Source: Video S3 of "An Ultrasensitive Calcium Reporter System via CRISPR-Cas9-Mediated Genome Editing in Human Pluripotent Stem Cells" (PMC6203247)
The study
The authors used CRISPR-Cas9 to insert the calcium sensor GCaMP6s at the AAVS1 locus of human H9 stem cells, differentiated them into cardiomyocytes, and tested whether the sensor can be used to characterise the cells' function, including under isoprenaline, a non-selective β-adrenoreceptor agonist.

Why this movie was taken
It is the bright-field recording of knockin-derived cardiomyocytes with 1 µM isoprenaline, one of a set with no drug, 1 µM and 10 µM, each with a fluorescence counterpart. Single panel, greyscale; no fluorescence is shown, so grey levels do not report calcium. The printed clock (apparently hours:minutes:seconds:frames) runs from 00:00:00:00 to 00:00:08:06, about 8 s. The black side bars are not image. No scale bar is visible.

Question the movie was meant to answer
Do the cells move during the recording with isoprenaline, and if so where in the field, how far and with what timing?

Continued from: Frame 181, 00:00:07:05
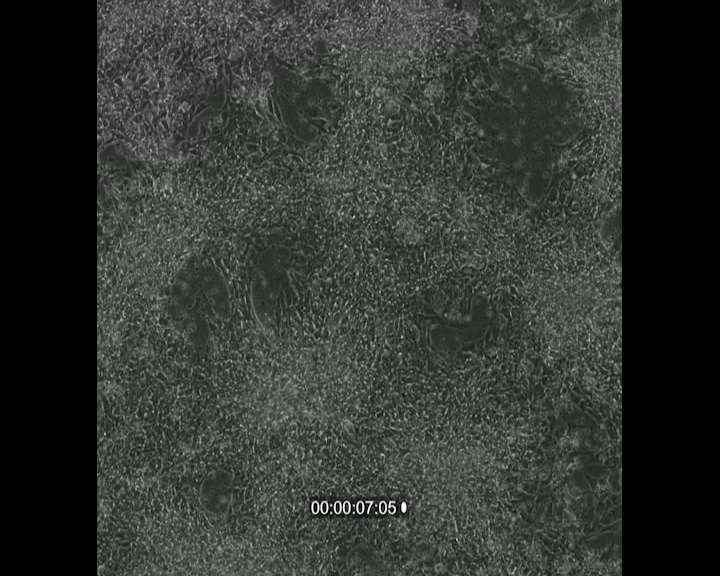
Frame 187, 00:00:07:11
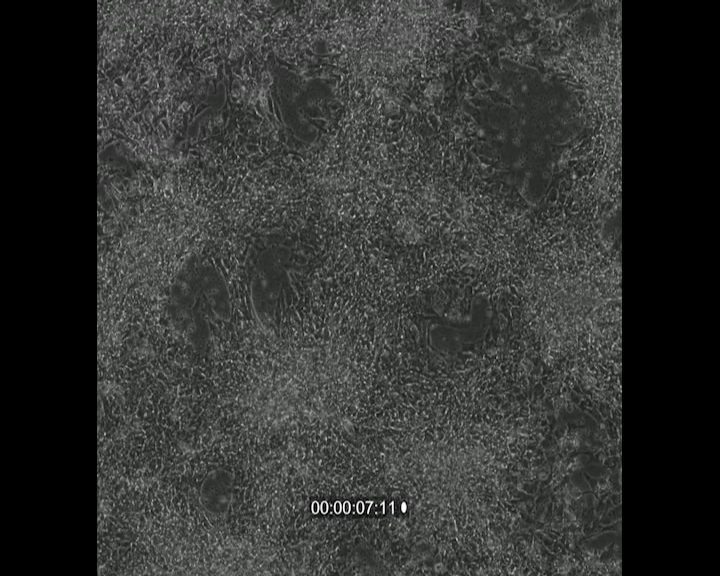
The cardiomyocytes complete their fourth shortening and hold it. The tissue remains near half displacement until 07:07, reaches the full amount by 07:08 and keeps it through 07:11, with the same size and directions as before.

The slower regions have now caught up, so the flank of the dense patch is drawn inward with the rest. The shortening phase took at most about 0.15 s, and the plateau that follows suggests that the myofilaments stay activated for several tenths of a second while calcium remains high. With most cells held by the substrate and by neighbours pulling against them, much of the force probably appears as tension rather than movement, which would explain why so strong a rhythm displaces the sheet so little.

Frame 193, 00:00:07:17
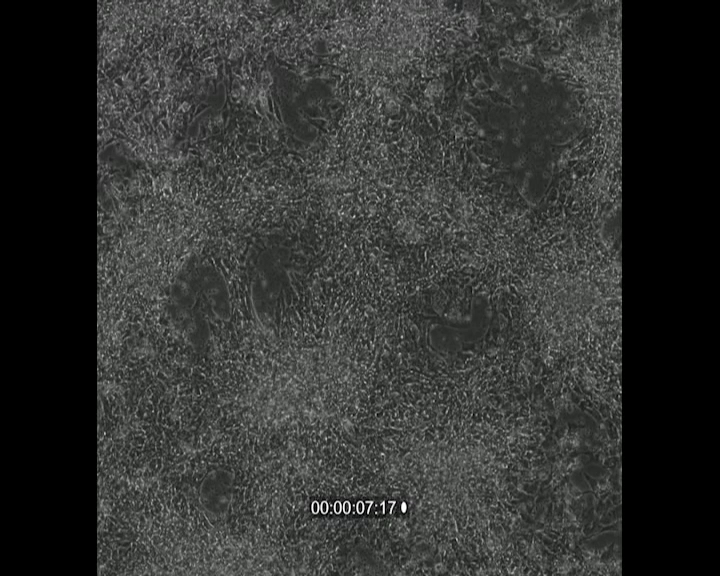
The cardiomyocytes relax from their fourth beat. The tissue stays fully shortened until 07:14, keeps a little over half of its displacement at 07:15 and is essentially back at rest by 07:17, so this twitch lasted about 0.48 s from its first movement.

As before, the tissue above and just below the L-shaped opening releases first, while the dense tissue above the paired openings and the flank of the dense patch let go last. Four beats with the same order of release and the same full recovery show a stable, healthy cycle of activation and relaxation. Nothing suggests incomplete relaxation, fatigue or a shrinking twitch over the recording.

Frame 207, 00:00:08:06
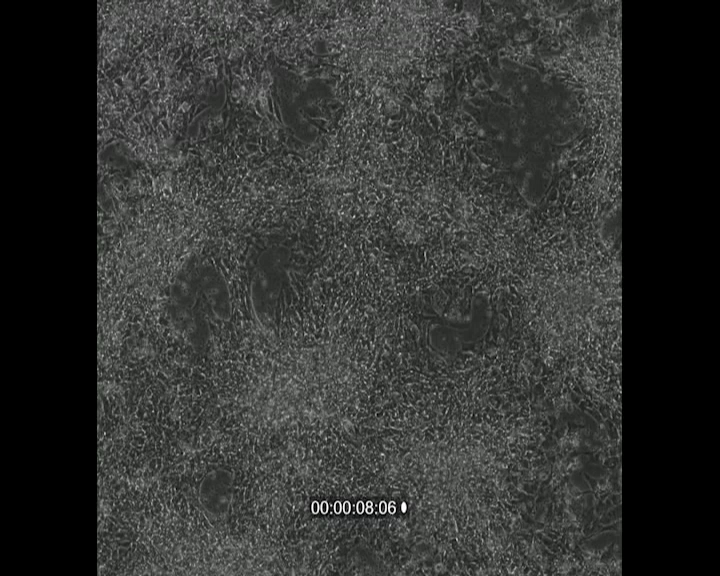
The cardiomyocyte sheet rests over these last 0.56 s, and the recording ends in the pause after its fourth beat, before a fifth would be due.

To the movie's question, the cells do move. The sheet beats at 00:09, 02:16, 05:00 and 07:05, with intervals of 2.2 to 2.4 s, or about 26 beats per minute. Each twitch lasts 0.40 to 0.48 s with complete relaxation between. Displacement is about 0.06% of the field's width in the typical cell and 0.2% in the most mobile patches, in the same directions every time, with the opening floors almost still. This fits one pacemaker driving a coupled sheet firmly held by its substrate. The stable amplitude and full relaxation show that the myocytes keep cycling calcium effectively with isoprenaline present. This recording alone cannot show what the drug changed, which needs the drug-free beat rate of the same cells.

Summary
The tissue is a nearly continuous, attached sheet of H9-derived cardiomyocytes, interrupted by smooth openings that are rimmed in places by elongated cells. In such cells generally, depolarisation admits calcium, the sarcoplasmic reticulum releases more, and myofilaments shorten until SERCA clears the calcium; gap junctions spread excitation. Isoprenaline (1 µM, inferred) typically hastens and strengthens this cycle through cAMP and PKA.

From 00:00 to 08:06 (seconds:frames), the sheet beats four times, starting at 00:09, 02:16, 05:00 and 07:05. Each time the tissue shortens within about 0.15 s, holds a plateau, and returns fully to rest 0.40 to 0.48 s after it began. Between beats it is still for about 1.7 to 1.8 s, without creep or stray local twitches. The same patches move in the same directions and by the same amount in every beat. Tissue around the L-shaped opening shortens and releases first, while the flank of the dense patch lags. The abrupt grain change at 03:15 is not a beat. The sheet showed no retraction or widespread rounding.

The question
The movie answers yes: the cells move throughout the sheet. The typical displacement is about 0.06% of the field's width and the largest about 0.2%, in the dense tissue above the paired openings, between the largest opening and the field edge, beyond the outer side of the L-shaped opening and below it. The floors of the openings barely move. Beats recur every 2.2 to 2.4 s, about 26 per minute. The movement is too small to notice by eye in widely spaced frames, but its pattern repeats almost exactly from beat to beat and is absent in the pauses. Without a scale bar it cannot be given in micrometres.

The drug-free bright-field recording of the same field shows beats about 3.5 s apart, each lasting 0.60 to 0.64 s, and the recording taken to be 10 µM shows them about 2.0 s apart. The matching GCaMP6s recordings have calcium transients about 3.8, 2.3 and 2.1 s apart. The order fits the inferred doses, and suggests that isoprenaline speeds the pacemaker, with most of the gain by 1 µM, and shortens the twitch; displacement is only slightly larger. Other stem cell-derived monolayers also beat faster with isoprenaline [PMC9299844] and contract for a shorter time with isoproterenol [PMC7511828]. The drug-free movie holds only two complete beats and one field was filmed, so the size of the effect is uncertain.

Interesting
1. Regions take part in each beat in a fixed order: those that shorten first also release first, and some are stretched or briefly pulled the other way. This is clear and repeats in all four beats. It could reflect the path of excitation, or strong cells stretching weaker ones on a stiff surface, as modelled for other monolayers [PMC9299844]. Fast voltage and GCaMP6s imaging with motion tracking, on rigid and soft substrates, would separate these.

2. Finely granular, dense patches alternate with coarser areas. In the GCaMP6s recordings of this field the dense patches have the largest calcium transients and the openings almost none, yet calcium amplitude predicts local movement only weakly. Dense patches are probably thicker or richer in myocytes, and their movement is probably limited by neighbours and attachment. Confocal sections with α-actinin staining and traction-force maps would test this.

3. Elongated cells curve along several openings. They could be non-myocytes, such as fibroblast-like cells, or myocytes aligned by tension at a free edge. The alignment is fairly clear; cell identity is a guess. Staining for cardiac troponin T and vimentin, then laser-cutting a rim to measure recoil, would test both ideas.

